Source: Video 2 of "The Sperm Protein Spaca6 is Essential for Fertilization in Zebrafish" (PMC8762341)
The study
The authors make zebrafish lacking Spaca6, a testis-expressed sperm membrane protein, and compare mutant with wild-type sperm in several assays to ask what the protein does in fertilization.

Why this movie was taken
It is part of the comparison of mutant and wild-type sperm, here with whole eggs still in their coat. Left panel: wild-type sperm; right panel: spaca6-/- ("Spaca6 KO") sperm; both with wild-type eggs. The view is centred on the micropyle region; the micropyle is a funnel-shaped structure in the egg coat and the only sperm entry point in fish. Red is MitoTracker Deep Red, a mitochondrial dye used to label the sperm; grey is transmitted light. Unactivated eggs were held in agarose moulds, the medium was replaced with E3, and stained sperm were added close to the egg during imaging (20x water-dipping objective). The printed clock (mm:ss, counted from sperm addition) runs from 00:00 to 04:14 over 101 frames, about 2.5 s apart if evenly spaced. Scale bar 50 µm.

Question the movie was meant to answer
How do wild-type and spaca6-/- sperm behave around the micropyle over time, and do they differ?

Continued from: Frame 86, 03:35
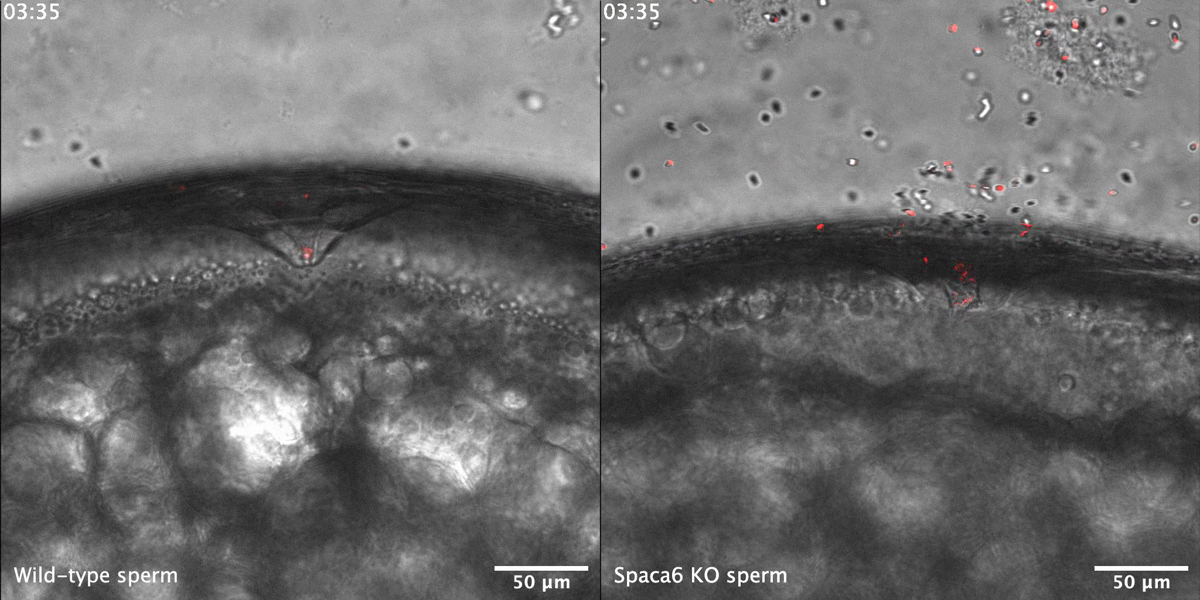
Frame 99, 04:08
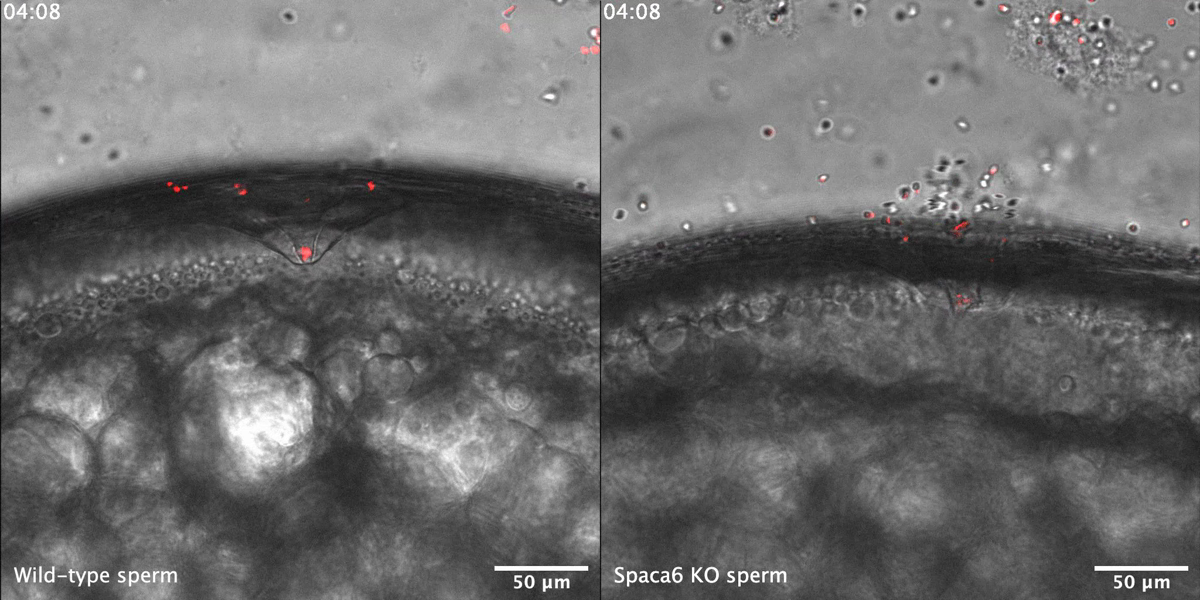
The Spaca6-deficient sperm that rose through the coat now sit at its outer mouth. At 03:38 the mid-coat cloud has largely gone and a dense MitoTracker clump has appeared in line with the funnel, about 30 µm above where the pack lay at 03:33, and by 03:40 the passage between is empty. The order from base to mid-coat to mouth within about 5 s fits a group moving outward together, actively or pushed, more than separate arrivals. The clump lasts past 03:53, edges slightly outward and loosens by 04:08. A small mutant group persists near the egg, recovering somewhat by 03:51 and dimming again by 04:08, so some sperm stay or re-enter.

The wild-type cluster is bright and compact by 03:38 and then barely changes, and nothing comparable leaves its funnel. Wild-type sperm on the chorion, including the one that had rocked by several micrometres, now shift by about a micrometre or less between frames. Loss of motility would explain this, as would firmer sticking.

Cortical vesicles remain plentiful in the left egg, and the slightly widened gap between coat and cortex has stopped growing clearly. Both genotypes reach the micropyle and some sperm of each remain. A mutant defect in holding on to the egg is possible, but the mass exit is one event in one crowded funnel.

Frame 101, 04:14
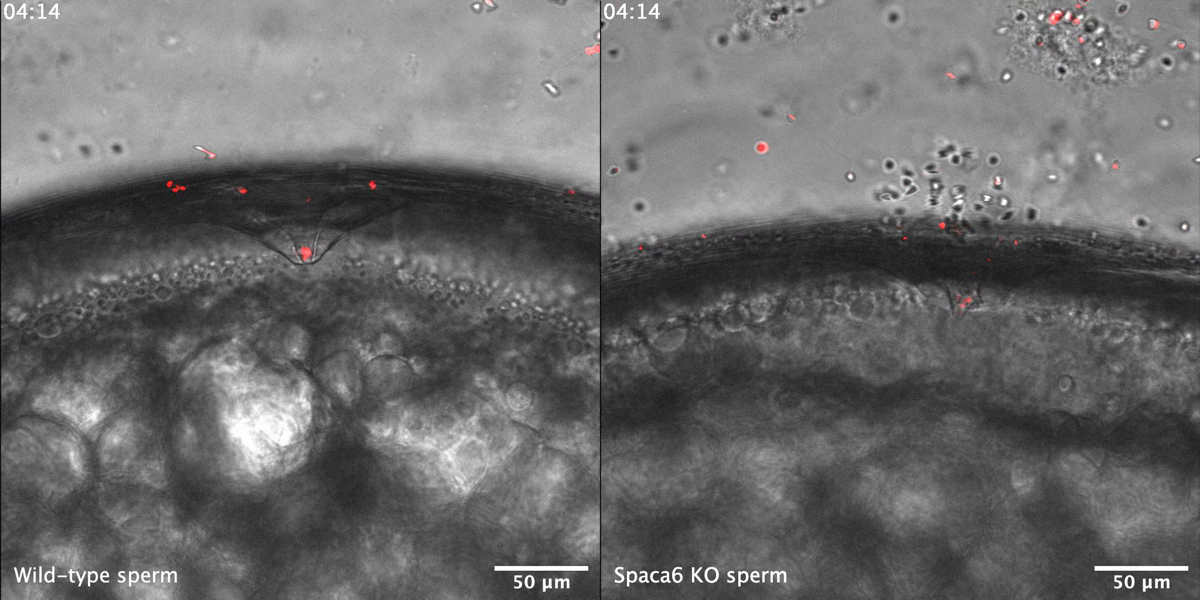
Sperm of both genotypes end the movie in the micropyle, so Spaca6 is not needed to find or enter this passage, nor for some sperm to remain there. The wild-type MitoTracker cluster remains compact just above the funnel tip. The mutant group, dim at 04:08, is clearer at 04:11 and still fills roughly 10 µm between the funnel walls at 04:14, but it covers only about a quarter of the area it did around 03:00. The clump at the mouth has mostly dispersed.

Over the mutant funnel, the swarm keeps rearranging while one labelled sperm on the nearby coat stays fixed. Those cells are thus moving relative to the egg, by swimming or flow. Another wild-type sperm appears just outside the coat, about 50 µm to the side.

Beside the wild-type-inseminated egg's funnel, the coat ends about 5 µm farther from the cortex than it began; the other egg shows a smaller, uneven widening. That is at most the beginning of chorion lifting, and cortical vesicles persist in the left egg. With one egg per genotype and unequal sperm supply, the looser and partly emptied mutant pack does not prove weaker attachment, though it would fit it. Any essential role for Spaca6 probably comes after arrival, at membrane binding or fusion, which this dye cannot resolve.

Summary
Fish sperm cannot digest the chorion, so they must swim down the micropyle to meet the egg membrane. At 00:00 both funnels meet the egg and no labelled sperm is in view. The first wild-type sperm touches the coat at 00:20, and one is in the funnel by 01:06. Spaca6-deficient sperm are on the coat by 00:58, probably visit the funnel at 01:11, and are clearly inside by 01:16. Both genotypes gather there by 01:33. The wild-type cluster grows until about 01:41 and then stays compact above the tip, its brief losses matching focus changes. The mutant cluster grows until about 03:00, and from about 02:45 mutant sperm also swarm over the funnel mouth. The mutant pack thins from 03:10 to 03:18, and much of it then rises through the coat at 03:35 and appears at the outer mouth at 03:38, leaving a small group inside to 04:14. Some wild-type sperm are held on the chorion, rocking at first and nearly still by 03:40. Beside the wild-type-inseminated egg's funnel the coat slowly parts from the cortex by about 5 µm; the other egg shows a smaller, uneven widening. Cortical vesicles persist in the left egg.

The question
Sperm of both genotypes approach the coat and enter the micropyle, and some of each remain to the end, so Spaca6 is not needed for these steps. The movie answers this clearly for these two eggs: entry shows by 01:06 (wild-type) and 01:16 (mutant), and both are inside at 02:04, 03:05 and 04:14. It answers whether the genotypes differ only partly. The mutant cluster is looser, crowds outside and loses many sperm outward at 03:35, which the wild-type cluster never does, but more mutant sperm were supplied and there is one egg each. Binding and fusion are not resolved here. The authors' companion recording on eggs without chorions does address binding: wild-type sperm build up and hold still on the egg membrane, while mutant sperm fill the medium and almost none stay in place. Their motility recording shows both genotypes swimming. Together these point to a defect after arrival, at stable binding.

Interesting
First, a group of mutant sperm leaves the canal together, moving about 30 µm outward between 03:33 and 03:38. Failure to hold the membrane, overcrowding, or fluid pushed out as the egg surface parts from the coat could explain it. I am fairly confident of the outward movement, because the base empties before the mouth fills and focus is steady, but not of the cause. Repeats with matched sperm doses, faster imaging, and beads in the funnel as flow markers would separate these.

Second, mutant sperm swarm over the funnel mouth from about 02:45 to 04:14, while the coat to either side stays sparse. A micropyle cue, a queue behind a full funnel, or flow could explain it. My confidence in any one cause is low. Tracking with equal doses, and immotile sperm as a flow control, would test this.

Third, coat and cortex part slowly from about 01:10, although cortical vesicles are retained in the left egg. Both eggs show it, so it is probably a response to water rather than to sperm genotype. The widening is fairly certain in the left egg and less so in the right; whether it is true chorion lifting, the egg drawing inward, or lifting slowed by the agarose mould is not known. Calcium and cortical-granule reporters, in moulded and free eggs without sperm, would tell.

